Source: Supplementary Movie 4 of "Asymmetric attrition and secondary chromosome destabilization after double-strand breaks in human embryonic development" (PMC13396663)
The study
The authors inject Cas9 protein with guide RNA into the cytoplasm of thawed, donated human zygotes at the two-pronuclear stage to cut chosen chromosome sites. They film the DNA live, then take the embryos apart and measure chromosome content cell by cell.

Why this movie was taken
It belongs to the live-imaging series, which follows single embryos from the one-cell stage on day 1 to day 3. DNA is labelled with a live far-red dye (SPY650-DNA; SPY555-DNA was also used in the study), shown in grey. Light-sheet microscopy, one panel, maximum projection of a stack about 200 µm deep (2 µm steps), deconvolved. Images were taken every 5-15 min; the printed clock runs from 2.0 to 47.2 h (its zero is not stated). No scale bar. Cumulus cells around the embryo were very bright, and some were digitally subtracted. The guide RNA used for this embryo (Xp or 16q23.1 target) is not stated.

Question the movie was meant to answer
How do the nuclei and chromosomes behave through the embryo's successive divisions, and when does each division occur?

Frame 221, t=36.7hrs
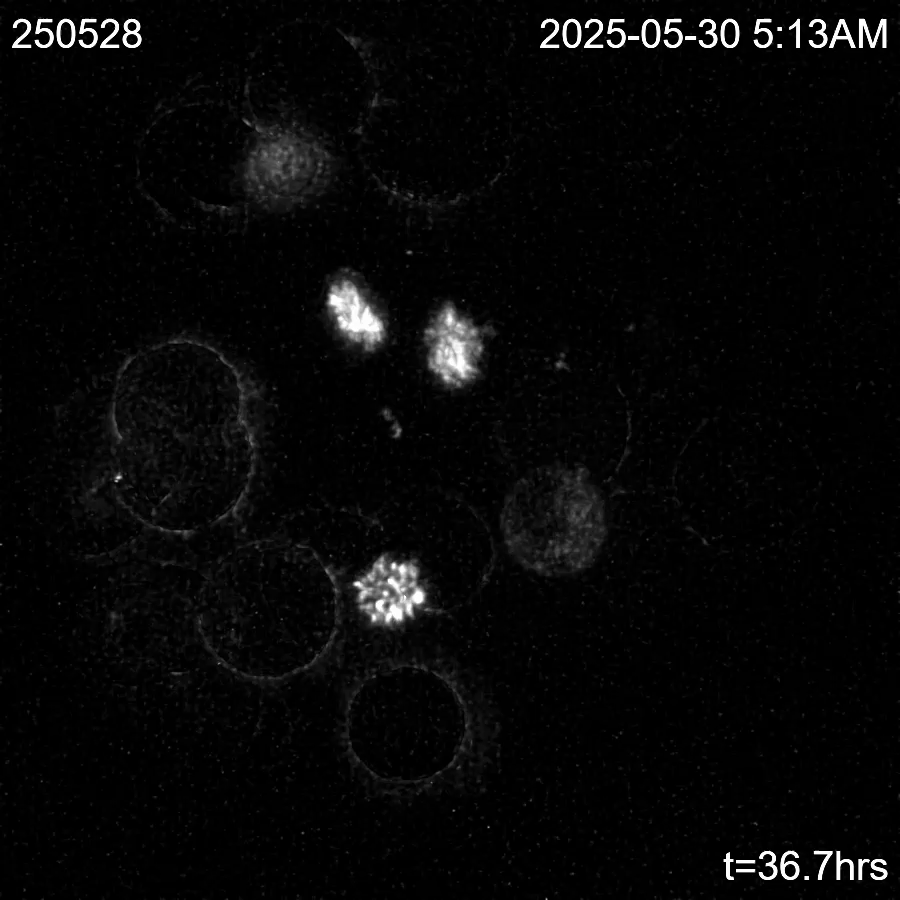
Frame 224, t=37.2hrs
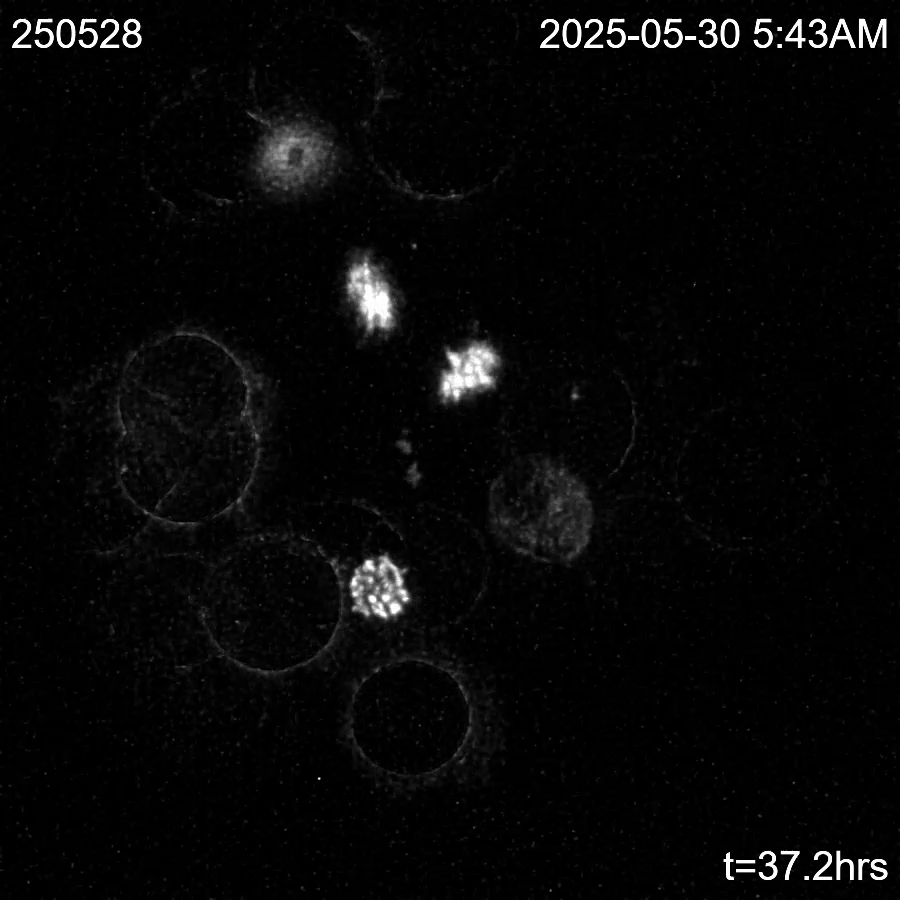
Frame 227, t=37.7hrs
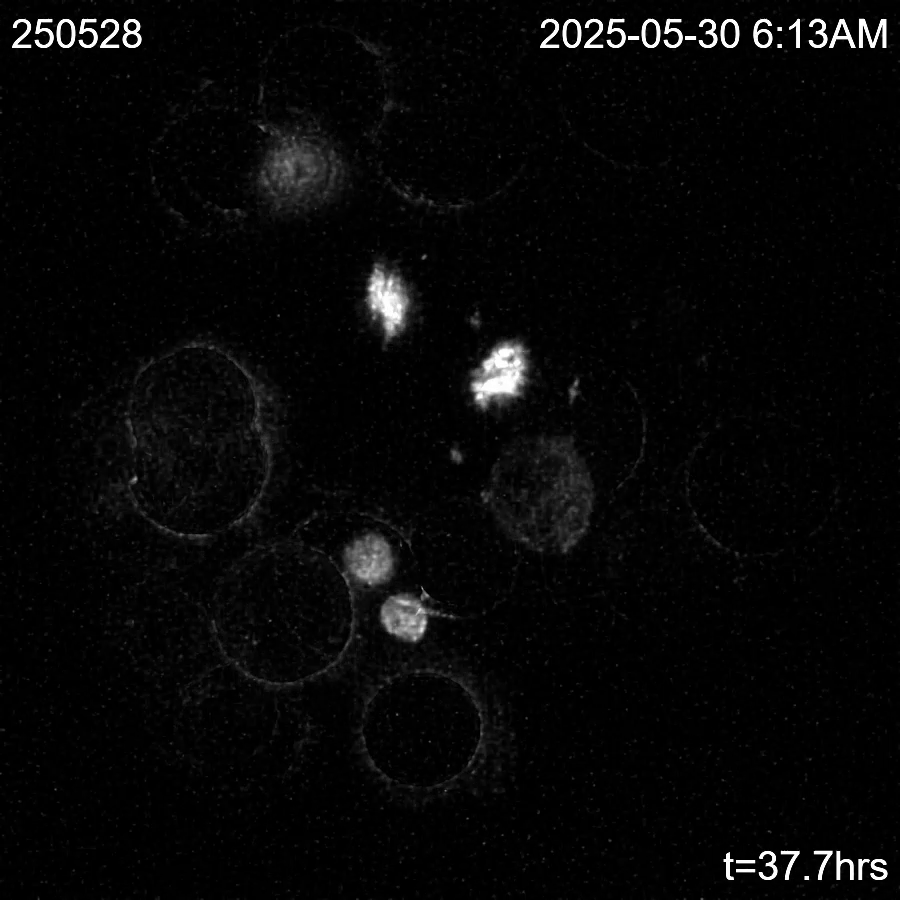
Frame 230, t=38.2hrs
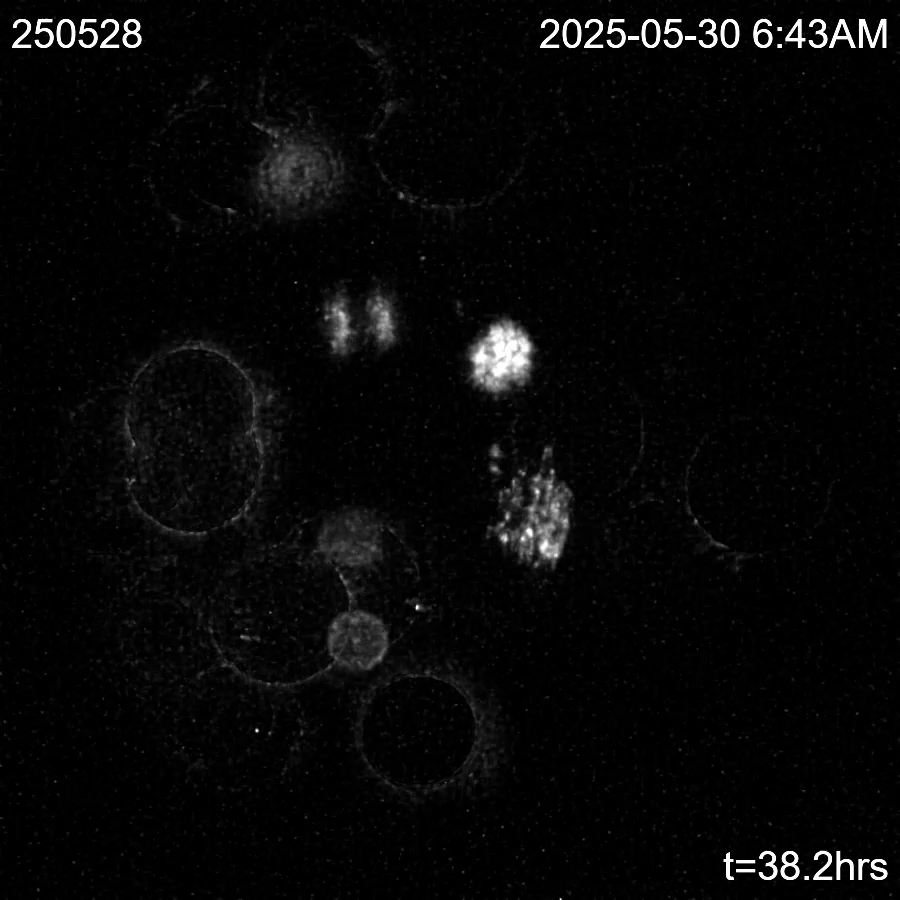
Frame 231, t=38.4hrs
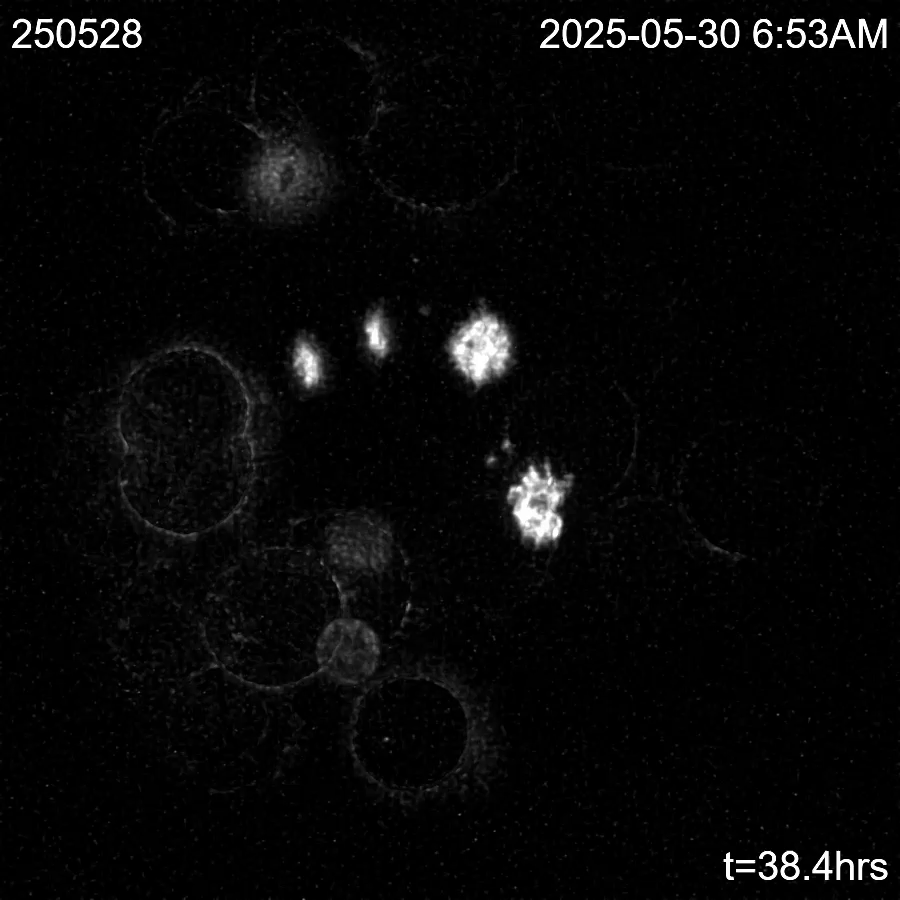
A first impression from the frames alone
Mitosis lasts longer in both cells of the lineage with stray DNA than in the other two cells. Seen: the notes and frames put nuclear collapse to anaphase at about 2.1-2.3 h in the first paired cell (35.9-36.1 to 38.1-38.2 h) and about 2 h in the second (36.6-36.7 to about 38.6-38.7 h). It takes about 1.2-1.4 h in the leader's first daughter and about 1.1 h in the fourth cell. DNA bodies off the spindle are seen beside only the two slow cells; two lie over the fourth cell later, but trace back to the first paired cell. Known: an acentric fragment has no kinetochore, so it should not itself hold the spindle checkpoint, whereas an unattached whole chromosome can. Inference: the slow mitoses may mean that some stray bodies carry kinetochores, or that these cells build their plates badly. Both cells still enter anaphase with stray DNA present, so any checkpoint hold is limited. With two cells per group from one embryo, this is only a hypothesis.

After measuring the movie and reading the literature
Slow divisions beside stray DNA: link not shown
In one human embryo, the two sister cells with DNA lying off the spindle took about 2.1 hours to divide against 1.2-1.4 hours for the other two, but an embryo its authors call normal showed a similar spread, and with 11 cells from three embryos the link is not shown.

The tests that would decide the cause cannot be run on these movies: a kinetochore or checkpoint marker, checkpoint inhibition, the original 3D stacks, and more embryos. What follows is timing only.

As this embryo goes from four cells to eight, its two upper sister cells (2 of 2) stay in mitosis longer than the other two. Nuclear collapse to chromosome separation takes 2.0-2.3 h and 1.8-2.3 h, against 1.2-1.7 h and 0.8-1.5 h. Images are evenly spaced at 10 min and none is repeated there. Stray DNA is also seen: two bodies beside the first sister and one fainter body beside the second. Later the first sister's bodies lie against the fast fourth cell in projection, where the paper's own panel points to them, so their cell is uncertain.

Is the stray DNA the reason? The comparison is mixed. In Movie 6, which the authors call normal, third mitoses last about 1.25, 1.67, 1.92 and 2.42 h, and the slow two are again a neighbouring, probably sister, pair. In Movie 3, a cut embryo, a cell with loose fragments took 1.2-1.7 h, while one with a lagging chromosome and a dot took 3.0-3.3 h.

Counts against my reading: 3 of 4 cells with off-plate DNA take at least 2.0 h, against 1 of 7 others. The pooled permutation gives p = 0.067 and ignores that cells share embryos. Reclassifying one doubtful cell makes it 3 of 5 against 1 of 6. The control is also imperfect: small unidentified bodies lie near its slow cells, which overlap, so their timings are less secure.

For a checkpoint hold, the paper links this embryo's bodies to chromosome 18 loss, so a centromere may be present, and the first sister waits with a plate already formed. The paper calls the loss spontaneous, though one guide has an off-target site on chromosome 18; I did not find which guide was used. Against it, the second mitosis shows no clear delay, though a recording gap leaves this open. Misaligned micronuclear chromatids did not lengthen mitosis in cultured human cells, the nearest known test, and the checkpoint is inefficient in mouse 2-cell embryos.

The paper reports the bodies (Supplementary Fig. 6) but no mitotic durations in what I read. It states no detectable effect of breaks on cycle kinetics. Published medians for the two earlier human mitoses are 135 and 105 min.

The timing observation is confirmed. The link to stray DNA is neither shown nor excluded. Ordinary variation is my best guess, at about 55%.

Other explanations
1. A stray whole chromosome 18 or centric piece holds the checkpoint: about 20%. For: the paper reports chromosome 18 loss in two of eight cells of this embryo, the second uncertain, so a centromere may be present; the first paired cell waits with a formed plate; the pooled trend (3 of 4 against 1 of 7) points this way. Against: both cells (2 of 2) enter anaphase with bodies recently off-plate; 1 of 2 Movie 3 cells with off-plate DNA is fast; no clear second-mitosis delay. In RPE-1 cells, misaligned micronuclear chromatids did not lengthen mitosis (PMC6051344). In mouse 2-cell embryos the checkpoint is inefficient (PMC10965688). Untested here.
2. A lineage property other than stray DNA (size, cytoplasm, spindle, an unseen attachment error) slows both sisters: about 18%. Fits Movie 6's slow pair too; not separable here.
3. Timing artefact from end-on anaphase, projection or 10-min sampling: about 4%. Bounds do not overlap, though one end-on anaphase is uncertain by a frame or two.
4. Phototoxic slowing or dye load: about 3%. All cells were imaged alike; not tested.

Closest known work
Nearest: PMC6051344 (passages read). RPE-1 cells with clearly misaligned micronuclear chromatids had mitotic timing like untreated cells (17 against 50 cells), with poor kinetochore and checkpoint-protein recruitment. It tests the proposed idea directly, in somatic cells, and finds no delay. Left as new here: only per-cell third-mitosis times in 11 human blastomeres of three embryos, with no established link.
PMC9643329 (passages read): live human embryos, breakdown-to-anaphase median 135 min in mitosis 1 and 105 min in mitosis 2. Same measure; third mitosis not timed in the passages read.
PMC10965688 (passages read): mouse zygote and 2-cell checkpoint inefficient, low Mad1, early APC/C activity. Other species, uncut.
PMC7618924 (passages read): misalignment and passive micronuclei in human blastocysts; mean mitosis about 51-53 min; no duration split by misalignment in the passages read.
PMC9066052 (abstract only): ensheathed misaligned chromosomes delay mitosis; the opposite outcome, in other cells.
PMC13396663: source paper.

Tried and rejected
Uneven steps or repeated frames as the cause: rejected for this window. Failure to form a plate: disfavoured for the first paired cell only (1 of 2), plate present from frames 218-219. Delay in Movie 4's second mitosis: only bounded because of the 11:30-13:15 gap. Movie 3 right-hand cell: excluded, since its collapse falls in a gap between 29.1 and 30.1 h. Movie 6 second mitoses: excluded by the same midday gap. Movie 4's first mitosis begins before usable frames. Blob tables supported staging by eye but could not separate overlapping cells. Not run: a blinded second staging, and timing of Movie 5 and of Movies 1 and 2 (first mitoses only).

